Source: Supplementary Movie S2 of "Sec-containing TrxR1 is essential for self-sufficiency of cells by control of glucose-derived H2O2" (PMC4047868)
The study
The authors compare immortalized mouse embryonic fibroblasts (MEFs) with floxed, functionally wild-type Txnrd1 (the gene for TrxR1), knockout MEFs derived from them, and knockout MEFs re-expressing TrxR1 with its selenocysteine or with cysteine in its place. They test what the enzyme does for cells grown alone.

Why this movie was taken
It is one of four movies (S1-S4) following individual cells without cell-cell contacts. Cells sit on fibronectin-coated 80 × 15 µm micropatterns on glass, in high-glucose (25 mM) medium at 37 °C and 5% CO2. The genotype is not labelled; from the file order it is probably the knockout (Txnrd1-/-), but this is unsure. Single panel, differential interference contrast, 20× objective, no fluorescent marker. Images were acquired every 30 min for 60 h; no clock or scale bar is printed, and some file frames may be repeats.

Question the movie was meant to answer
What happens to each isolated cell over the recording (does it divide, die or do neither), and when?

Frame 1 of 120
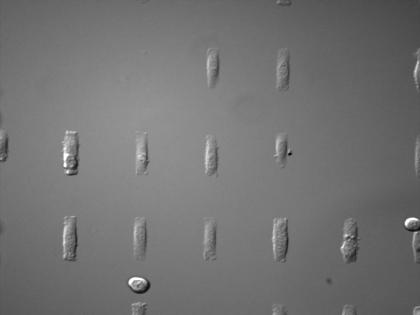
Each fibroblast here lives alone on a fibronectin strip, held by integrin adhesions and cut off from its neighbours by glass it cannot readily grip. Eleven strips lying wholly in view are occupied, and most of their cells have spread into flat, elongated bodies that take the strip's shape, several with a discernible nucleus, so adhesion and the cytoskeleton are working at the start. A few differ: one cell in the middle row is thick, with a rounded body near one end, and another in the row below is pinched at mid-length. Either could be incompletely spread, contracting, or two cells sharing a strip. Two compact, refractile cells sit off the strips; they are probably unattached, but rounding alone cannot separate poor adhesion from mitosis or early death.

TrxR1 normally uses NADPH to keep thioredoxin reduced, which supports peroxide removal by peroxiredoxins and deoxynucleotide synthesis by ribonucleotide reductase. In other work, the glutathione system can cover much of this when TrxR1 is missing. High glucose may add oxidative load, although it also feeds NADPH production. The experiment asks whether a cell, probably lacking TrxR1, can survive and divide without contacts. DIC reports shape, not redox state, and one frame shows no fate yet.

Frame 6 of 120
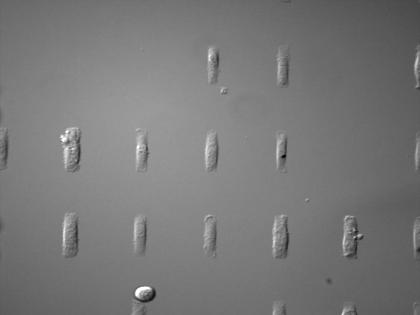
The anchored fibroblasts hold their adhesions and finish spreading over about 2.5 h, with no division or clear death. The short cell in the middle row now reaches further along its strip, as integrin adhesions and actin growth would allow. The pinched cell in the lower row loses its rounded lower half and flattens, leaving small blebs at its side. That favours late spreading over collapse, though two cells sharing the strip remains possible.

The thick cell is the restless one: blebs or folded protrusions appear at its flanks in every frame and end as a cluster at its upper end, while its lower part becomes smoother. Its cortex is probably contracting against weakly attached membrane, which could be untidy spreading, early death, or a second cell on top.

The lower off-strip cell drifts but stays round throughout, longer than a normal mitosis usually lasts, so poor attachment is likelier. The other one leaves its place by the third interval, apparently loose, its fate unknown.

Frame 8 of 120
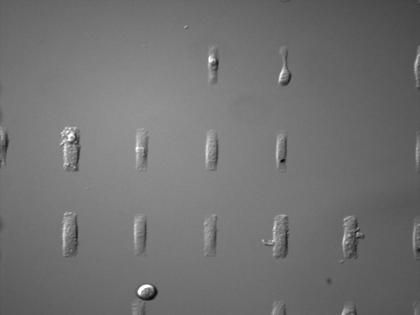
The right-hand cell of the top row pulls most of its body into one end within an hour, the clearest shape change so far. Its mass first shifts to the lower half, then swells into a smooth teardrop still tied to the upper end by a thin tail. Actomyosin contraction is probably outpacing adhesion along the tail while the far contact holds. This could be polarised migration along the strip, mitotic rounding or early death; the lack of blebs argues mildly against apoptosis. Its neighbour also gathers a thick, refractile centre between flattened ends, with the same ambiguity.

The thick cell's upper end breaks into many small blebs while the lower part stays spread, which strengthens the idea of a dying second cell on top. In the lower row, one cell extends a thin side process over the glass, and the formerly pinched cell keeps blebbing, so my late-spreading reading is less secure. The off-strip cell remains round. No division is visible.

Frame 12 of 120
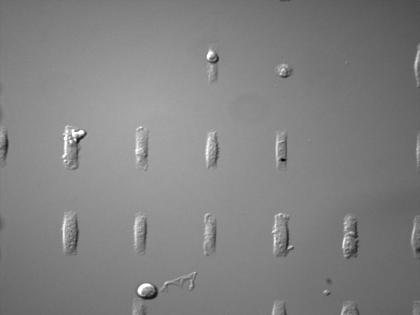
The right-hand cell of the top row completes its collapse and probably dies. It loses its tail and becomes a smooth, refractile oval within 30 min; by the next interval it is a dull, granular remnant with a thin fringe, unchanged for the following hour. Two daughters never appear, so mitosis and simple migration now look unlikely. Rapid loss of refractility without visible blebbing suggests membrane rupture and leakage of cytosol, a lytic death, although brief apoptosis between frames cannot be excluded. DIC cannot say whether oxidative damage is the cause.

Its neighbour's refractile mass shifts back and forth, then forms a ball at the upper end above a flat remainder. That cell may be contracting in failing attempts to stay spread, or a rounded cell may be sitting on a flat one.

The thick cell's blebbing mass now bulges off its strip while the rest remains spread. In the lower row, the side process retracts, and the formerly pinched cell shows a transverse crease without prior rounding, favouring two cells or a fold over cytokinesis.

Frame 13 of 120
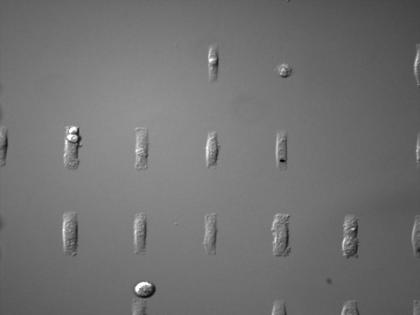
The top-row cell beside the dead remnant re-spreads, so its earlier collapse was reversible and it is still alive. Within 30 min its ball flattens into a body filling much of the strip, with only a refractile band across the middle, like the thick centre it showed before. Actomyosin contraction and adhesion are probably alternating in one cell; two newly spread daughters meeting at that band, or a second cell, remain possible.

The thick cell's irregular blebbing mass resolves into two smooth, refractile spheres touching at its upper end, above a lower part that stays spread. They could be the daughters of an overlying cell, since blebbing often accompanies cytokinesis, making this the first candidate division and weakening my dying-cell reading. But hours of blebbing also fit large apoptotic fragments or blebs. Daughters should flatten soon; fragments should not.

The dead remnant stays inert, the off-strip cell remains rounded, and the formerly pinched cell keeps its waist without separating.

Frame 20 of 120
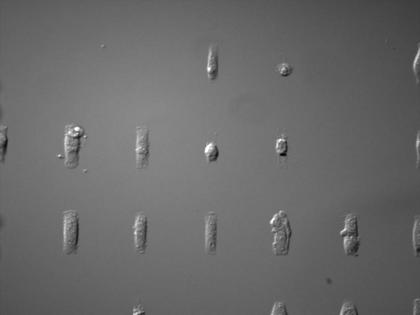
Two more anchored fibroblasts in the middle row lose their spread form. The third cell narrows, then pulls into a refractile ball within an hour and stays rounded for about 1.5 h, trailing retraction fibres that show it had been adherent. Mitotic rounding is plausible, but so is early death. Its right-hand neighbour then shrinks over 1-1.5 h into a small, granular, angular body, which looks less mitotic and more like dying. At the lower field border, a partly hidden cell also draws its flat end into a lumpy, refractile knot within 30 min, at about 8 h. None has divided.

The thick cell's two spheres did not flatten: they gave way to one smooth ovoid overhanging the strip, which later lost refractility and became vesicle-like while the flat part persisted. That weakens my candidate division and favours a failing second cell or a large bleb, though a lost daughter cannot be excluded.

The top-row survivor keeps moving its refractile mass along the strip, consistent with one contractile living cell. In the lower row, the cell that once extended a side process now folds and bulges over the glass, and the formerly pinched cell forms a side bleb. The off-strip cell leaves within one interval, confirming weak attachment but not its fate.

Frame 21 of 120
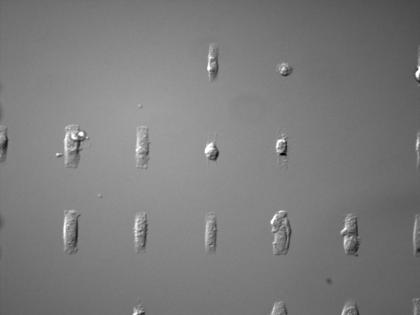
A further fibroblast, cut off by the field's right edge in the top row, loses its spread form within 30 min: its visible flank gives way to a smooth, refractile ball with a thin strand running up the strip. Actomyosin contraction is probably overcoming its adhesions. Mitotic rounding, a reversible collapse like the top-row survivor's, or early death would all look like this at first.

The rounded third cell of the middle row has now stayed round for about 2 h without a cleavage furrow, and its outline turns slightly lumpy. Fibroblast mitosis usually takes about an hour, so delayed mitosis or early death now looks likelier than a normal division. Its right-hand neighbour stays shrunken, with faint retraction fibres or membrane remnants along the strip, and does not re-spread.

The thick cell's overhanging vesicle shifts and becomes a compact refractile body while the flat part persists, which still favours a failing second cell or bleb. The survivor moves its mass back toward mid-strip.

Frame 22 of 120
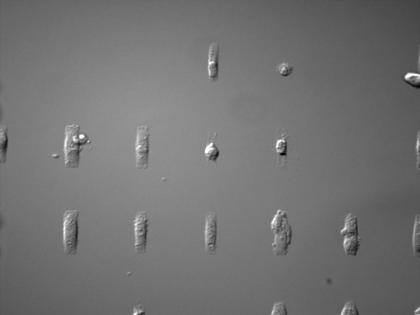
The fibroblast at the right edge of the top row does not stay a ball: within 30 min its smooth, refractile body lengthens sideways and juts over the bare glass, while a faint trace remains along its strip. Rounding followed by elongation would suit anaphase or early cytokinesis, so mitosis gains some weight. However, no furrow or second daughter is visible, and the field edge hides the rest; a contracted cell swinging off its strip, or a large bleb, is equally possible.

The folded cell in the lower row loses its smooth fold and becomes lumpy along much of its border. Its cortex is probably blebbing as it contracts, perhaps the start of death, but its footprint is still nearly full length.

The thick cell's overhanging body now looks like a cluster of small spheres beside an intact spread part, further favouring a fragmenting second cell. The middle row's third cell remains round at about 2.5 h without dividing, and its shrunken neighbour does not recover.

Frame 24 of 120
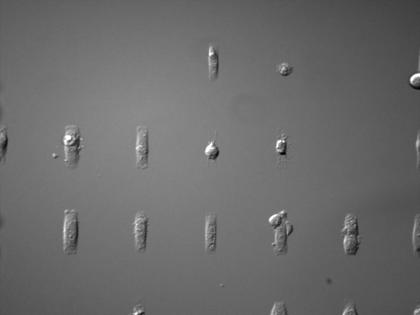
The folded cell in the lower row gathers its lumpy border into a few large bulges within an hour. A smooth, refractile lobe swells beside its upper end and a smaller one hangs from the opposite flank, while a narrower flat part still holds nearly the full strip. Cortical contraction is probably driving cytoplasm into weakly anchored regions, but a second cell rounding up on top would look similar. Much of the adhesion survives, so death is not established.

The cell at the right edge draws its sideways extension back into a smooth, rounded body. With no furrow or daughter in view, my anaphase suggestion loses weight, although the field edge may hide one.

The thick cell's refractile cluster swings back over the spread part, so it remains tethered or adherent. The middle row's third cell has now been round for about 3.5 h without dividing, making normal mitosis unlikely; its neighbour stays shrunken. The top-row survivor shifts its mass to the upper end, still contractile.

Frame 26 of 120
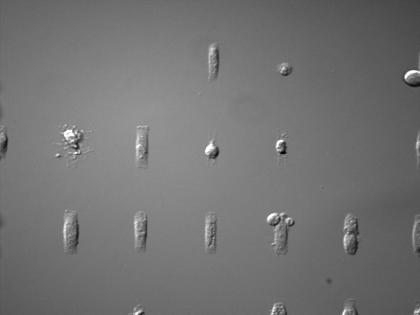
The thick cell in the middle row dies. Its flat part, which had held the strip for about 12 h, pulls into a refractile mass with a short tail and radiating fibres within 30 min, and by the next interval it has broken into clumps and beads scattered around the old footprint. Abrupt contraction followed by fragmentation suggests apoptosis, with actomyosin tearing the body from its adhesions and leaving retraction fibres, though DIC cannot show caspase activity. Because the flat part and the overlying body fail together, my second-cell reading weakens; one cell blebbing for hours before collapse is now simpler.

The folded cell's bulges round into spheres at its upper end while its flat part stays anchored. The thick cell went through a similar stage, so it may be at risk. Two cells that still hold their strips coarsen: the lower row's third cell gathers lumpy granules along its middle, and the partly hidden cell below the folded one turns ridged and beaded. That could be vacuole formation or early contraction.

The top-row survivor spreads evenly again, losing its refractile mass. The edge cell again juts over the glass, without a visible furrow. The middle row's third cell stays round at about 4.5 h and its neighbour stays shrunken; neither divides.

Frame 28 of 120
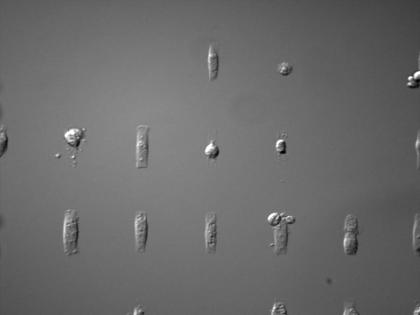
The fibroblast at the right edge of the top row ends its smooth rounded phase in a burst of blebbing. It remains a refractile ovoid for the first half hour, then within the next becomes several unequal spheres beside its strip. Early death would do this, and so would cytokinesis: in companion Movie S3, a dividing fibroblast passes through just such an uneven cluster one frame before two daughters re-spread. That cell was round for only about an hour, whereas this one has been round for about 3.5 h, so a delayed division, a mitotic exit without division and apoptosis all stay open; the field edge hides the rest.

The thick cell's remains draw together into a compact, lumpy mass within 30 min, and most radiating fibres vanish, leaving a few beads. It stays refractile rather than going dull like the first dead cell, which suggests its membranes still hold and supports apoptosis over immediate lysis.

The folded cell keeps its spheres above an anchored flat part. The top-row survivor tapers at its upper end but stays spread. The lower row's third cell stays coarsely granular but holds its strip. The middle row's third cell is still round at about 5.5 h, and no confirmed division is visible.

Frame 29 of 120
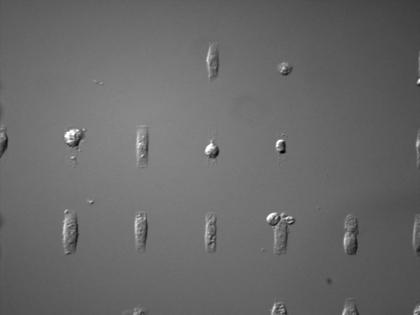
The fibroblast at the right edge of the top row loses its cluster of spheres from view within 30 min, leaving one small refractile piece beside its faint strip. The blebs may have been pulled back by cortical actomyosin, as happens when a cell leaves mitosis and starts to re-spread, or the cluster may have swung out of view or detached. Division, recovery and death all remain possible, since most of the cell lies outside the field and no daughter appears.

The thick cell's remains grow more finely lumpy while staying refractile, and several surrounding beads are gone. This suggests continued blebbing or packaging into apoptotic bodies, with loose fragments washing away.

The folded cell keeps its spheres and anchored flat part, so it has not yet followed the thick cell into collapse. The top-row survivor broadens at mid-body, showing that its adhesions still support spreading. At about 6 h, the middle row's third cell remains round, without a furrow, and its shrunken neighbour does not re-spread, having lost most of its retraction fibres. No division is visible.

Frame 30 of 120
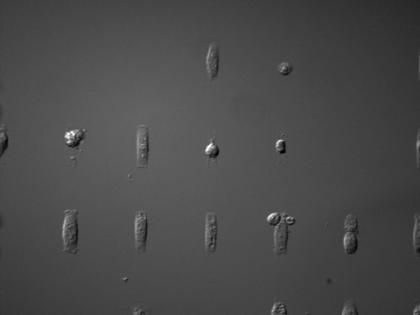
The system changes little over this half hour, and failing cells stay apart from well-anchored ones. The fibroblast at the right edge of the top row no longer shows its refractile piece, only a faint trace of its strip. Its body has been withdrawn, detached or moved beyond the field, so its fate cannot be read from what remains visible.

In the folded cell of the lower row, the small sphere between the two larger ones flattens into a low tuft, while the larger spheres and the anchored flat part keep their form; the whole field is dimmer here, so their apparent clearing is not a change in the cell. Cortical actomyosin has probably drawn that small bleb in. Its formerly pinched neighbour keeps its waist, with a distinct oval lower half, which still fits two cells or a fold.

The thick cell's remains stay compact and refractile. The lower row's third cell remains coarsely granular on its strip. The middle row's third cell has been round for about 6.5 h without dividing, and its shrunken neighbour does not recover, whereas most spread cells, including the top-row survivor, keep their adhesions.

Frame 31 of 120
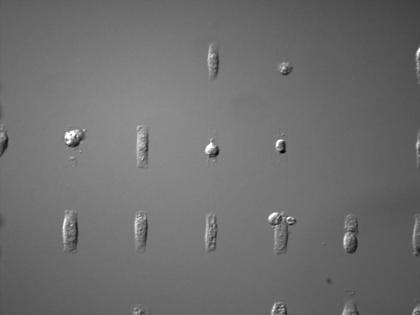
The fibroblast at the right edge of the top row is probably alive. Within 30 min an elongated, refractile flank returns along its strip where only a faint trace had remained. Adhesion and actin-driven spreading have probably refilled the strip after hours of rounding and a burst of blebbing. Rounding, uneven blebs and re-spreading form the sequence that dividing cells show in companion Movie S3, so a slow, hidden division is a real possibility; a reversible collapse like the top-row survivor's, or mitotic exit without division, would leave the same visible flank. Only one margin can be seen, so daughters cannot be counted.

The folded cell keeps its two bulges and anchored flat part with little change, so the bulges are stable structures rather than passing blebs.

The thick cell's remains stay compact. The middle row's third cell is still round at about 7 h with a small bleb or tether at its top, and its shrunken neighbour does not recover. The lower row's third cell is still full length but coarsely granular. Most other anchored cells stay spread, and no confirmed division is visible.

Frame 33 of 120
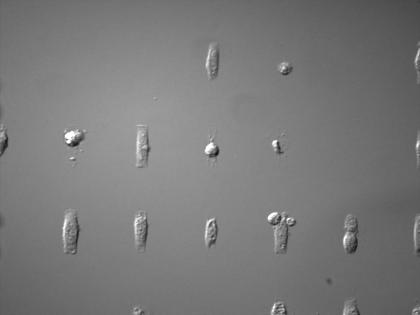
The lower row's third fibroblast begins to lose its hold on its strip. Its coarsely granular body narrows and draws in slightly at the upper end during the first half hour; by the next, both ends have pulled inward, leaving a shorter, thicker, tapered body. Actomyosin tension is probably overcoming the end adhesions. Early mitotic rounding or a reversible contraction would begin this way too, but the hours of coarsening beforehand make stress or approaching death somewhat likelier. No blebbing or furrow decides it.

In the middle row, the shrunken cell abruptly narrows and loses about 30% of its contrast, leaving a small, thin body that still carries a dark particle at its lower end. Membrane failure with leakage of cytosol would do this, although a body tipping onto its side would also look narrower. After about 6.5 h without recovery, its death is very likely.

The top-row survivor bows outward along one flank, and the edge cell briefly forms a refractile bulge but keeps its spread flank, supporting its survival. The folded cell keeps its bulges and anchored flat part. The middle row's third cell remains round at about 8 h, and no division is visible.

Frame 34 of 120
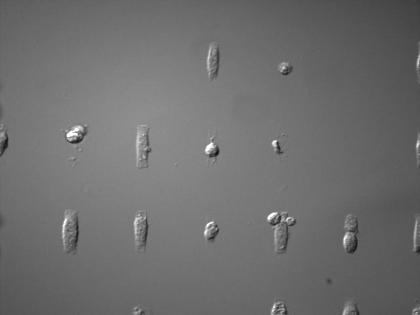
The lower row's third fibroblast loses its grip on both strip ends within this half hour, shrinking from a tapered body to a compact oval around mid-strip. Contraction began slowly and then sped up, as expected when actomyosin tension breaks the remaining adhesions one after another. The oval is lumpy and only modestly refractile, whereas mitotic cells are usually smooth, bright spheres, so early death looks likelier than mitosis. Re-spreading remains possible, since the top-row survivor recovered from a similar collapse.

The thick cell's remains consolidate into a more sharply bounded, folded, refractile ovoid with fewer loose fragments below, probably apoptotic bodies packing together. Its spread neighbour keeps its full strip, and the small knob on its flank is slightly more distinct, perhaps a bleb.

The top-row survivor draws its bowed flank back in. The middle row's third cell has been round for about 8.5 h, the folded cell keeps its bulges and anchored flat part, and no cell divides.

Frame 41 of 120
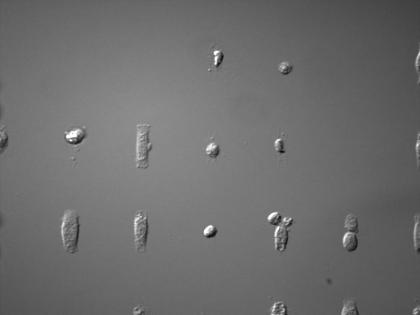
The top-row survivor's recoveries end, and it probably dies. Within 30 min its evenly spread body wrinkles into refractile ridges with frayed ends. By 1.5 h it has contracted into a wedge, then a small, dense remnant that stays put, with fibres and beads left on the strip. Actomyosin is probably tearing it from its adhesions while the cell loses volume, as in apoptosis; its slow shrinkage without a smooth sphere argues against mitosis.

The middle row's third cell, rounded for about 10 h, turns dull and granular within an hour and stays so. Its membrane has probably failed, either directly or as secondary necrosis after apoptosis, so delayed mitosis is now very unlikely.

The lower row's third cell shrinks into a smooth, refractile ovoid. That smoothness alone would suit mitosis, but the small volume and over 3 h without a furrow favour death. The folded cell's flat part narrows late and its smaller bulge turns lumpy, so its anchorage is now weakening. No cell divides.

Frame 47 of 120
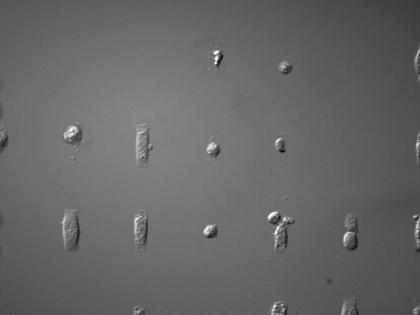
The thick cell's remains lose their membrane barrier about 11 h after it collapsed. They stay a folded, refractile ovoid for 2.5 h, then within 30 min become a rounder, duller, granular mass with a faint halo. Such a delay followed by an abrupt change fits apoptosis ending in secondary necrosis, which apoptotic cells reach when no phagocyte removes them [PMC10657445]; leaking cytosol would lower the refractive contrast, although DIC does not measure leakage.

The lower row's third cell turns lumpy and less refractile in the same last interval, about 6.5 h after rounding and without a furrow. Its membrane is probably failing too, so death is now much likelier than delayed mitosis. The top-row survivor's remnant stays small and beaded, supporting its death.

A lower-row cell cut off by the right edge changes abruptly at about 22 h: within 30 min its smooth flank gains a small bleb and then turns ridged and beaded over the next hour, probably an early stage of collapse. The folded cell's flat part grows more granular but still holds. The lower row's first cell keeps remodelling its flanks, as a living, spread cell would. No cell divides.

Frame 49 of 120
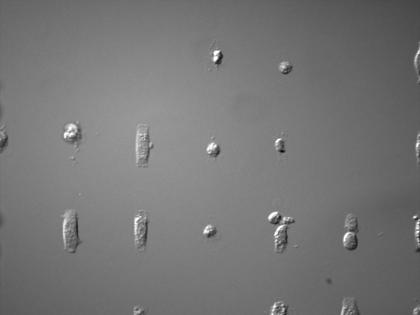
The lower row's third fibroblast probably completes its membrane failure, about 7 h after rounding. Within 30 min its lumpy ovoid becomes a smaller, granular clump with a faint fringe of material, and it changes little in the next half hour. Leakage of cytosol after an apoptotic-like collapse would explain the sequence and agrees with the thick cell's late change, whose granular remains now only rearrange slightly. No furrow ever appeared, so I count this cell as dead without division.

By contrast, the lower row's first cell is still active: its bowed flank straightens within 30 min and a small process forms near its lower corner, showing that actin and adhesions still work. The folded cell's flat part rounds into a smoother, bent lobe below its bulges, a sign that its cortex may be contracting further, though it keeps its footing. The lower row's edge cell stays rough-flanked. The middle row's spread cell holds its strip, and no cell divides.

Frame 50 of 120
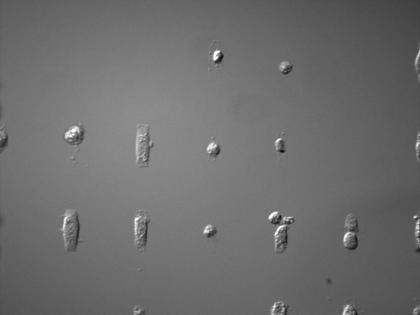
The living cells that remain keep working their edges while, at the field's lower border, another cell may be starting to lose its hold. This partly hidden fibroblast, below the pinched cell, draws in its broad, tapered upper end within 30 min and becomes a shorter, rounder, more refractile cap. Actomyosin is probably pulling against failing end adhesions. Mitotic rounding or a reversible contraction, as the top-row survivor once showed, would look the same, and most of the cell lies out of view.

The lower row's first cell thins its corner process to a strand and puts fine projections out from its opposite flank, so its actin is still active. The middle row's spread cell keeps its full strip, but its upper end looks smoother and flatter and its granular cytoplasm sits more centrally. That could be ordinary redistribution or early contraction.

The thick cell's corpse only shifts and rearranges. The folded and pinched cells hold their forms, and no cell visibly divides.

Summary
Each fibroblast survives alone by balancing integrin adhesion to its fibronectin strip against actomyosin contraction, and here that balance fails in one cell after another over 60 h. Most anchored cells held or finished spreading during the first 2.5 h. The top row's right-hand cell collapsed and turned granular at about 3.5-4.5 h. In the middle row, the third cell rounded near 8 h and its right-hand neighbour shrank at about 9 h. The thick cell blebbed for about 12 h, then contracted and fragmented (12-12.5 h). The lower row's third cell, coarsely granular for hours, collapsed at 16-16.5 h. The top-row survivor, which had recovered once, failed at 17-18.5 h. After the last note, the lower row's first cell wrinkled at 27 h and was compact by 29 h, the folded cell's flat part drew in by about 31 h, the pinched cell's lower half went dull at about 41 h, and the lower row's second cell rounded at 42.5 h and shrivelled by 45.5 h. Several rounded bodies later turned dull and granular, probably through membrane failure. TrxR1 loss could lower antioxidant reserve and make such failure likelier, but DIC shows neither redox state nor cause, and the genotype is uncertain.

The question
Largely answered. Of eleven cells lying wholly in view, six had probably died by 24.5 h without a visible division: see frames 8-12 (top right), 18-33 and 39-41 (middle row's fourth and third cells), 25-47 (thick cell), 33-49 (lower row's third cell) and 35-41 (top-row survivor). Five still held their strips at frame 50: three were spread, one was folded and one was pinched. Four of these five had probably died by 46 h. The last, the middle row's second cell, rounded for about an hour near 30 h, re-spread with no second daughter visible, grew long and thin over the glass, then rounded again at about 57.5 h; its fate is open, though its lumpy form suggests dying. I saw no confirmed division among the eleven. The same imaging in companion Movies S1 and S3 does catch division: a spread cell rounds, cleaves and re-spreads as two daughters within about 1.5 h, and many cells leave their strips and spread over the glass by 60 h. So the lack of division here is probably real, although those movies are also unlabelled and cannot by themselves tie the deaths to TrxR1. Of the border cells, four collapsed or turned ridged (frames 17, 25, 45 and 50), and the one at the right edge of the top row may have divided out of view. Off-strip cells remain undetermined.

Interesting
First, collapse is sometimes reversible: the top-row survivor re-spread by frame 13, and the middle row's second cell rounded at frames 60-61 and was spread again by frame 63. Brief energy or redox stress, or mitotic entry without division, might release adhesions before commitment to death. I am confident of both recoveries, not of the cause. Imaging roGFP with a caspase reporter and a histone label, with and without blebbistatin, would test it.

Second, the interval between collapse and loss of refractility varied: an hour or less in the top right cell, about 6.5-11 h in four others. This could mean direct lysis versus apoptosis with secondary necrosis, which follows when no phagocyte clears the cell [PMC10657445]. My confidence is moderate. Annexin V, propidium iodide and caspase or ferroptosis inhibitors would separate them.

Third, the edge cell stayed round for about 3.5 h, broke into uneven blebs at frame 28 and was spread again by frame 31. A cell in Movie S3 shows the same blebs as it divides, but after only about an hour of rounding. A delayed mitosis, perhaps from short deoxynucleotide supply, is possible: TrxR1 feeds ribonucleotide reductase in T cells [PMC5945637]. My confidence is low, because most of this cell lies outside the field. A wider field with a histone label would decide.

